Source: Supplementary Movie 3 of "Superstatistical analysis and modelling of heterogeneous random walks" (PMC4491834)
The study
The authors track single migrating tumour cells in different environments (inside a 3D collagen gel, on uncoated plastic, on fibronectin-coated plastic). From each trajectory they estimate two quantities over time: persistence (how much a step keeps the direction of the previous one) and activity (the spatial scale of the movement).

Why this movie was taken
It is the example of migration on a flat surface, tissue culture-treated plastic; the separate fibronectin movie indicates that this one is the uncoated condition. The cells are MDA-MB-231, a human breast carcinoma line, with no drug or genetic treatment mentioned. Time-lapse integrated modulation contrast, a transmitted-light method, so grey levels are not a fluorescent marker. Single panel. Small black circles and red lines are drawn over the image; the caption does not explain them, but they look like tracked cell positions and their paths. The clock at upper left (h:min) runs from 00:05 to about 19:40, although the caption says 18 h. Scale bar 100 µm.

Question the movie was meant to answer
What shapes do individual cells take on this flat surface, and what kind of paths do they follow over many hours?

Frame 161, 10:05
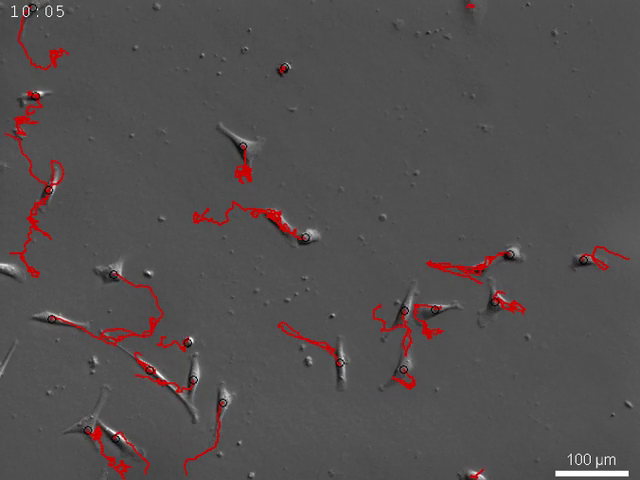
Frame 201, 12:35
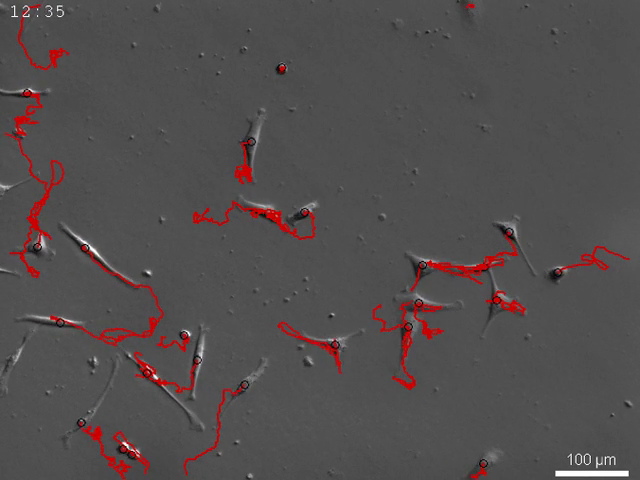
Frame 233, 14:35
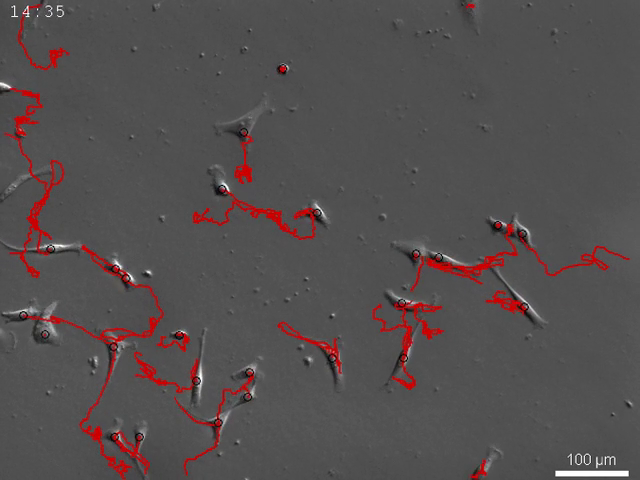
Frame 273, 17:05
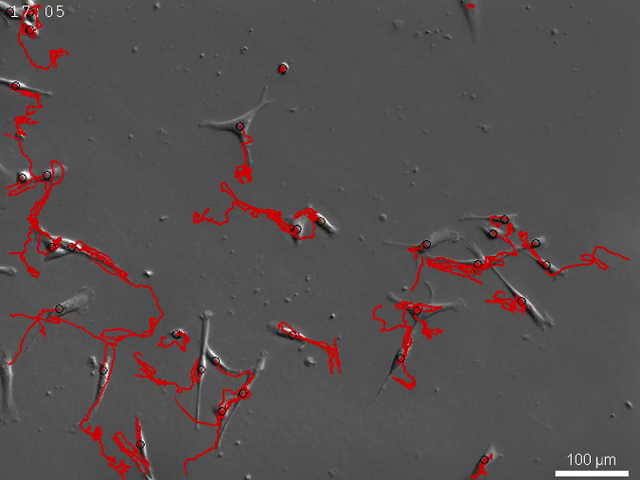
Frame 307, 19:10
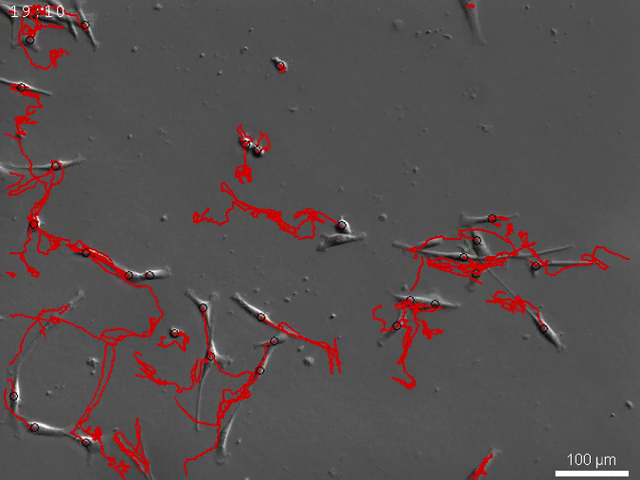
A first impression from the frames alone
An unrelated cell meets an hours-old track roughly side-on and turns along it. Seen: after its sudden jump, the long spindle drifts to lower right until its marker lies on the bottom runner's drawn path (about 14:35). By 15:10 it has turned sharply and moved up that path toward the runner's daughters. The runner laid this stretch several hours earlier. The notes report only that the spindle overlaps a sibling, not that it joined the track. Inference: deposited matrix or membrane may capture and reorient a front. The main rival is contact guidance, because one daughter's process seems to reach down the same path at 14:35. Unlike retracing by the same cell, this turn cannot be explained by front-rear reversal.

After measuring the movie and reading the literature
Crawling cancer cell turns along another's old path
In one event, a breast cancer cell crawling on plastic met ground another cell had crossed earlier and turned along it, but it first reached that cell's living daughter, so the old track cannot be credited with the turn, and the paper's caption already says cells retrace the paths of others.

Two tests that the claim needs could not be run: a stain for residue on the old path, and a set of crossings far from living cells. The test that could be run, the count of cells on other cells' old tracks, came out against guidance. The claim is therefore limited to one event in one cell.

What is seen. A runner crossed the lower-left field at about 08:45-09:25 and its tail left the relevant ground at about 12:40. A long spindle reached the edge of that ground by about 13:00; its body advanced abruptly between frames 215 and 217, reached the drawn line by 14:20, paused about 20 minutes and then moved up and right, turning about 78 degrees. The turn shows in cell shape, not only in the overlay.

What order things happened in. A lobe appears right of the line at 13:40, 27-43 um from the runner's daughter, narrows the gap to 12-24 um at 13:55 and 3-8 um at 14:05, and meets the daughter within resolution by 14:20. The body turns at 14:40-14:55. For the body, the first reader's refuting condition, touching the daughter before turning, is met. For the lobe it is not, but the red line hides its link to the spindle in two frames.

What goes against old-path guidance. The movement cuts diagonally to the daughter; its measured angle to the old nuclear path averages 49 degrees, no better than random; the cell later backs away. Among definitely different cells, coincidences with old tracks are not enriched, 25 points in 6 pairs against 44 in 9. The best other pair is a cell returning along its own path beside a living neighbour.

What goes for it. The tip paused at the path edge, the front spread up and down the old path, and the diagonal lies over the runner's last tail, although the runner's ground fills 60% of the window. Alignment at the few cross-cell coincidences leans toward following in both flat-surface movies.

The positive control works: tracks of any cell, self included, are re-used well above null on plastic (462 against 247), not in count on fibronectin. Self re-use dominates it.

The paper's caption already says cells retrace their own paths or those of others; viewed figures and supplement page do not measure it. Following of deposited trails is shown directly elsewhere. The cause here is untested. Verdict: a real turn, confounded, of a kind the authors already noted.

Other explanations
(1) Old-path guidance as main cause (matrix, vesicles or retraction-fibre remnants), about 25%. For: tip pause at the path edge, T-shaped front, lobe bending before contact, lobe over the tail's last position. Against: measured angle to the nuclear path 49 deg; cross-cell coincidences not above null; no residue seen; runner's ground fills 60% of the window, so 93-100% overlap in frames 223-225 is weak; the daughter lies at the end of the same ground. (2) Chance turn after the abrupt body advance, about 18%. For: 25 against 44 coincidence points. Against: close match in place and the bridge to the daughter. (3) Overlay or tracking artefact, about 2%. The track is restarted at the body jump, but the turn is visible in cell shape.

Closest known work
PMC4491834 (opened; nearest): its caption names this behaviour for this movie, without measurement. PMC7190671 (opened): HT1080 cells extend protrusions over deposited exosome trails and migrate along them in 2D and 3D, with a pathfinding index; trails labelled, different line, fibronectin-coated dishes. PMC10431708 (opened): MDA-MB-231 cells adhere to and follow membranous tracks left by fibroblasts; preferential adhesion is lost when tracks are removed; same follower line, different depositor. PMC8257581 (opened): MDCK, Caco2 and RPE1 footprints; a first batch of cells changes the motion of a second, with fibronectin and laminin deposits shown for MDCK; mostly patterned lines. PMC4435734 (abstract opening only): exosome secretion and directional movement. Left as new: only the description of this one confounded event.

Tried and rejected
Population test: two marker detectors failed; the third finds the cells with extra detections and gives fragmented tracks, 90 main and 210 fibronectin. First null run gave no output. Positive control: re-use of any track at least 2 h old, self and fragments included, is raised in main (462 points, null mean 247, max 338; 52% within 30 deg, null 38%). On fibronectin 824 against 727, within the null count range, though the fraction within 30 deg (39%) slightly exceeds the null 95% (38%). Definitely different cells: main 25 against 44 points, mean angle 33.7 against 44.3 (5% limit 33.8); fibronectin 47 against 81, angle 37.2 against 45.5, 49% within 30 deg against null 95% of 43%. So counts are not raised in either movie, while alignment leans toward following in both; points are correlated and pairs few. The control is dominated by self re-use, so sensitivity to cross-cell following is unproven. My earlier by-eye gap of 28 um at frame 223 was replaced by the measured 12-24 um.

